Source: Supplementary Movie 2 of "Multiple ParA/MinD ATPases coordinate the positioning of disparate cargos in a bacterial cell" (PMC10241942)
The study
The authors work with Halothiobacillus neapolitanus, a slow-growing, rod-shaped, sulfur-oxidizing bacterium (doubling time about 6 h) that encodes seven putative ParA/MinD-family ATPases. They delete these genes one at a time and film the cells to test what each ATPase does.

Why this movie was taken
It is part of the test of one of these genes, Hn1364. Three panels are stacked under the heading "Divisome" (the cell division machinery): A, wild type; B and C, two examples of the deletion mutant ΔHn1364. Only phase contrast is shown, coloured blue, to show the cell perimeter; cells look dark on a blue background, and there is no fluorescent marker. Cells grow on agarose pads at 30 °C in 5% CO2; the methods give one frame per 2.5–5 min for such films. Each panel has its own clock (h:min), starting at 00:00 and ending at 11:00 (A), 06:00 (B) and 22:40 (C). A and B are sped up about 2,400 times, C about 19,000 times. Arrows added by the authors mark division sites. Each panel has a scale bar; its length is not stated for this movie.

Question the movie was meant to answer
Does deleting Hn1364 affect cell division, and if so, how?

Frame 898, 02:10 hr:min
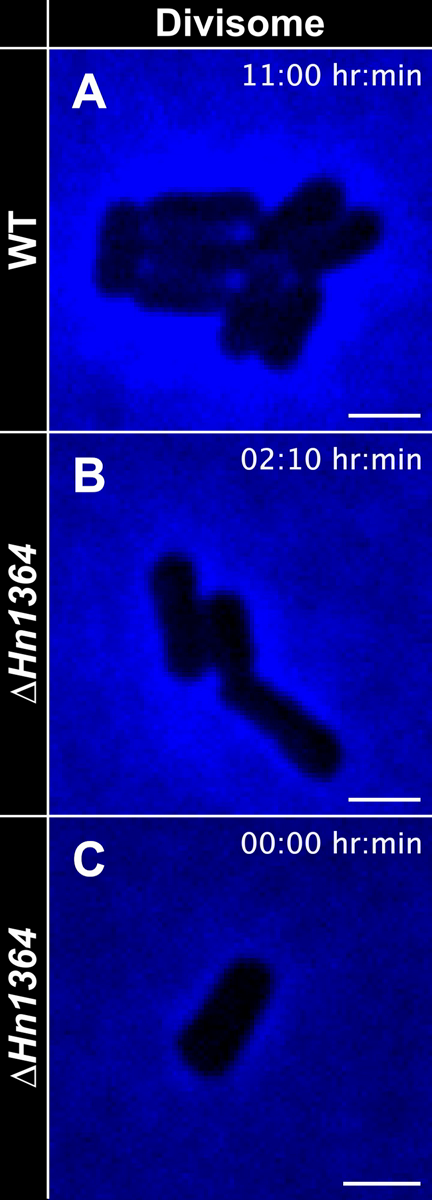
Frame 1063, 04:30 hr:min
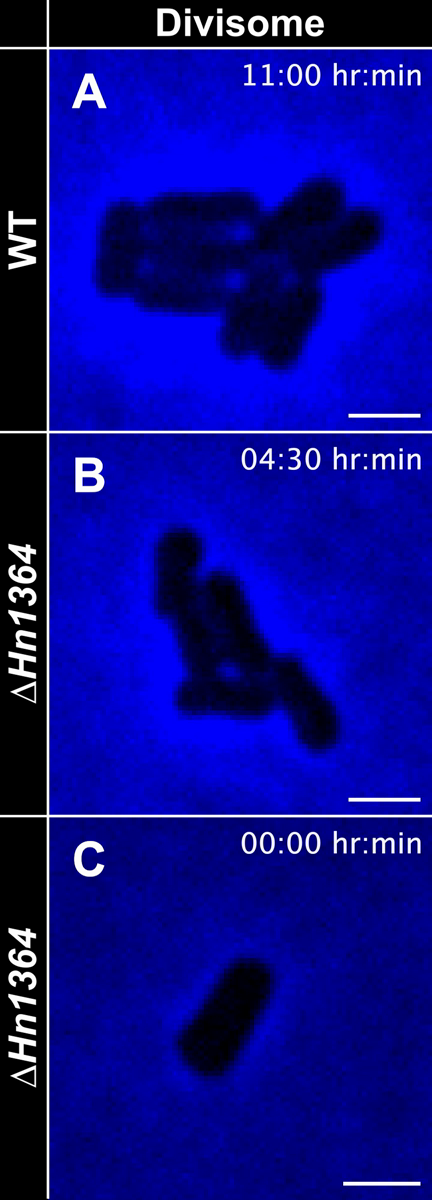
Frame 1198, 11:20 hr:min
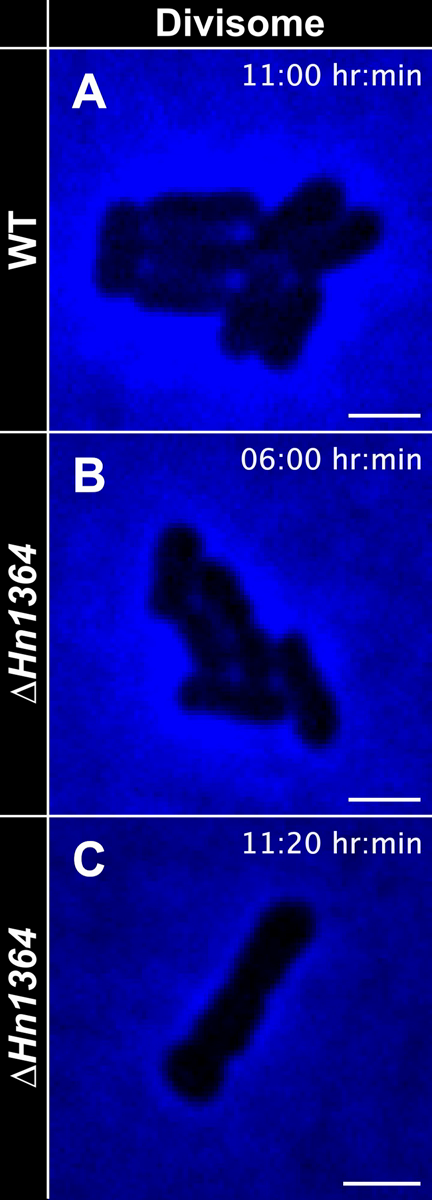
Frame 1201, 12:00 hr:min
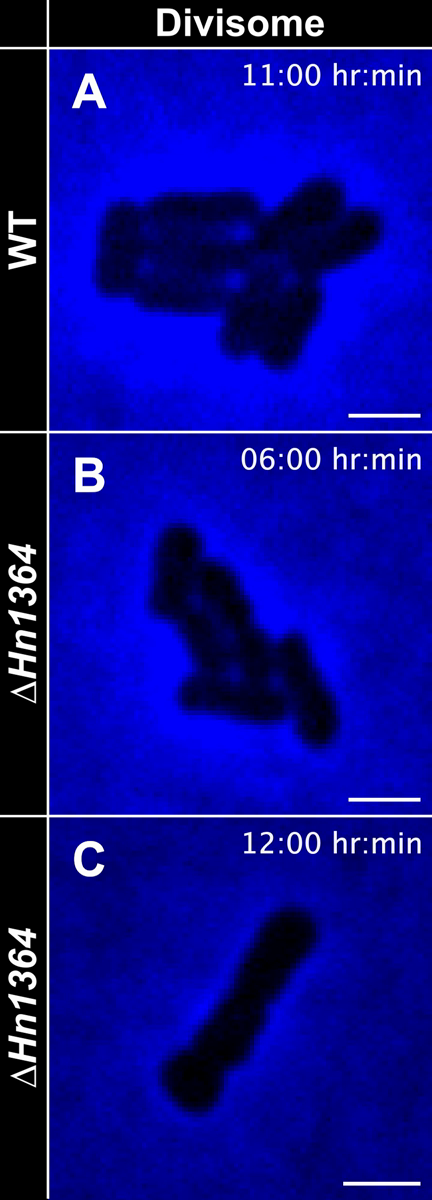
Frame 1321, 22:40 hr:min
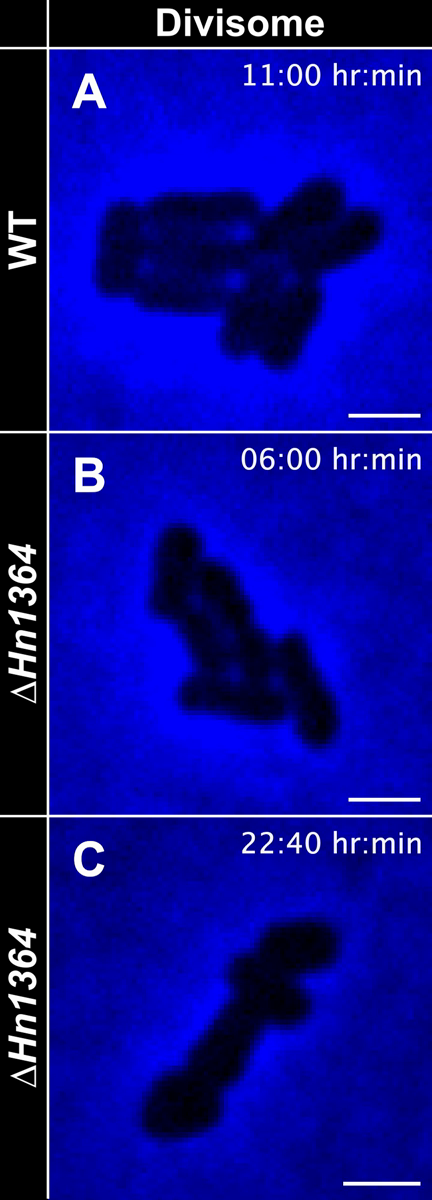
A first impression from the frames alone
A constriction that starts on time idles for about 19 h and still goes on to divide. The waist appears within the first 80 min, about when wild type constricts. It stays at roughly 60–65% of the greatest cell width while the cell more than doubles in length, then comes apart between 20:40 and 21:20. In E. coli, losing Min control mainly changes where septa form, so a long-lived, reversible arrest of a near-central septum is not the simplest prediction. Possible causes are an FtsZ ring starved by competing sites, unsegregated DNA held under the septum, or a ring that left behind a passive dent and later reassembled. Phase contrast cannot separate these, and a single sick cell is also possible.

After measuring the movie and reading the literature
A pinched, slow-growing mutant cell waits 19 hours
One bacterium lacking the division-placing protein MinD pinched near its middle, grew very slowly for 19 hours without coming apart there while two more pinches formed one after another, and then separated; a second mutant cell growing at normal speed did not wait that long, so the cause is open.

What cannot be tested comes first. These films carry no FtsZ, DNA or membrane label, no slow-growing wild-type cell, and only two ΔHn1364 (ΔminD) cells. No cause can be shown.

The event itself is real, in one cell. In panel C a waist is clear by 01:20 and can be followed in every 40-min image to 20:40. Its width stays at 35.9 ± 1.1 px while length grows 1.82-fold. By 21:20 the part above it has swung out, as wild-type daughters do. Two further waists arise in turn, the lower by 10:00 and the upper around 18:00; the lower is still attached at 22:40. The caption's 'multiple divisions simultaneously' fits the late picture, not the order of events.

The count speaks against a general effect. Of six mutant waists in the movie, one is held about 19 h and one, in the same cell, over 12 h without resolving. The other four took about 1, 1, 3 and 4 h, against about 1.5 h for the one wild-type division measured.

Growth separates the two mutant cells. Panel B doubles its length in about 3 h, like wild type, and completes two of its three waists in about 1 h. The panel C cell slows to a doubling time of 53 h, then 21-26 h. In growth terms its wait is about 0.9 doublings, against about 0.4 in wild type. Slow growth or damage is therefore my leading explanation, at about 55%. Against it, the wait is still about double the wild type's, and the same slow cell frees its upper waist in about 3 h.

Optics limit the rest. Wild type also sits at 0.59-0.67 of its greatest width before release, and in a blur model closed and half-open necks look nearly alike. Relative to neighbouring lobes the mutant waist is 0.76-0.80, which leans towards an open neck, though flattened poles could mimic it. A finished septum with failed separation stays possible (about 20%); each half does pinch near its own middle.

The paper plots where and how many constrictions form, not how long they last. The nearest work I opened is the B. subtilis minD mutant, with persistent competing Z-rings, septation 2-3 times slower and occasional delayed cells that divide at several sites (PMC7078482). What is left as new is one cell of a slow-growing species with a 19 h visible hold. I give a direct MinD effect on completion about 10% and score interest low.

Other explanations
1. FtsZ or divisome starved by competing sites because MinD is lost (about 15%). For: later sites appear and one frees itself first or together with the old one; panel B's early third waist waits about 4 h while a later-deepening one separates; B. subtilis minD precedent (PMC7078482). Against: the lower competing waist in panel C becomes clear only at 10:00, long after the hold began; fast release in panel B; no FtsZ seen.
2. Septum completed early, daughters left linked (about 20%). For: WT sits at a similar width and ratio for over an hour before swinging apart; in the blur model closed and half-open necks differ by only about 2-3 px; each half pinches near its own middle (lower 68 of 152 px, upper 62 of 129 px at 20:40); release is abrupt. Against: waist over neighbouring lobes is 0.76-0.80, matching a neck about 0.65-0.7 open rather than closed round poles (0.59-0.69), and panel C's edges are sharper than A's (6.2-7.2 vs 8.3-9.0 px). Flattened poles give 0.67-0.76 and weaken this.
3. Unsegregated DNA under the septum (about 6%). For: ΔminD gives anucleate cells. Against: near-central site; the paper finds segregation active in ΔminD; no DNA imaged here.
4. Ring lost, passive dent, later reassembly (about 3%). For: relative waist softens at 4-9 h. Against: absolute width changes by under 3 px.
5. Tracking, focus or splice artefact (about 1%). Against: minimum found in every image, stable edge width.

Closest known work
Nearest: PMC7078482 (opened, passages): B. subtilis minD mutant; Z-rings persist, many rings compete, FtsZ-to-septation time is 2-3-fold longer, and occasional long-delayed cells then divide at several sites simultaneously or slightly offset. Same: long wait, several sites, late offset divisions. Differs: FtsZ label, plate septation, many cells, average division rate near normal. Left as new: one H. neapolitanus cell with a visible waist held about 19 h. PMC5345879 (opened, passages): E. coli lacking MinC, SlmA and ZapB; final opening of the septum is invisible in phase contrast; DNA-transfer pauses of 8 min or more in 10% of events, none on the scale of hours. PMC2844427 (abstract opening only): MinCDJ promotes divisome disassembly. PMC5061873 (abstract only): FtsZ-deprived E. coli filaments keep division sites that activate later. PMC3856364 (opened, keyword search, no match on timing). PMC10241942: source.

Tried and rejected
Rejected as stated: that 60-65% of greatest width shows a half-finished constriction (WT shows the same ratio before release). Rejected: panel B's first waist seeming to widen again after 0:30 as a reversal; the bent, shearing halves most likely cause it, and a local-axis profile from the lower pole replaced the whole-cell axis for the lower waists. First panel-B loop printed nothing because of frame numbering. Scale of 1 µm for panel C's 76-77 px bar is inferred from published cell lengths and used only in the blur model, whose pixel size and blur are assumed. Literature searches for long-held constrictions in min mutants gave no closer match.

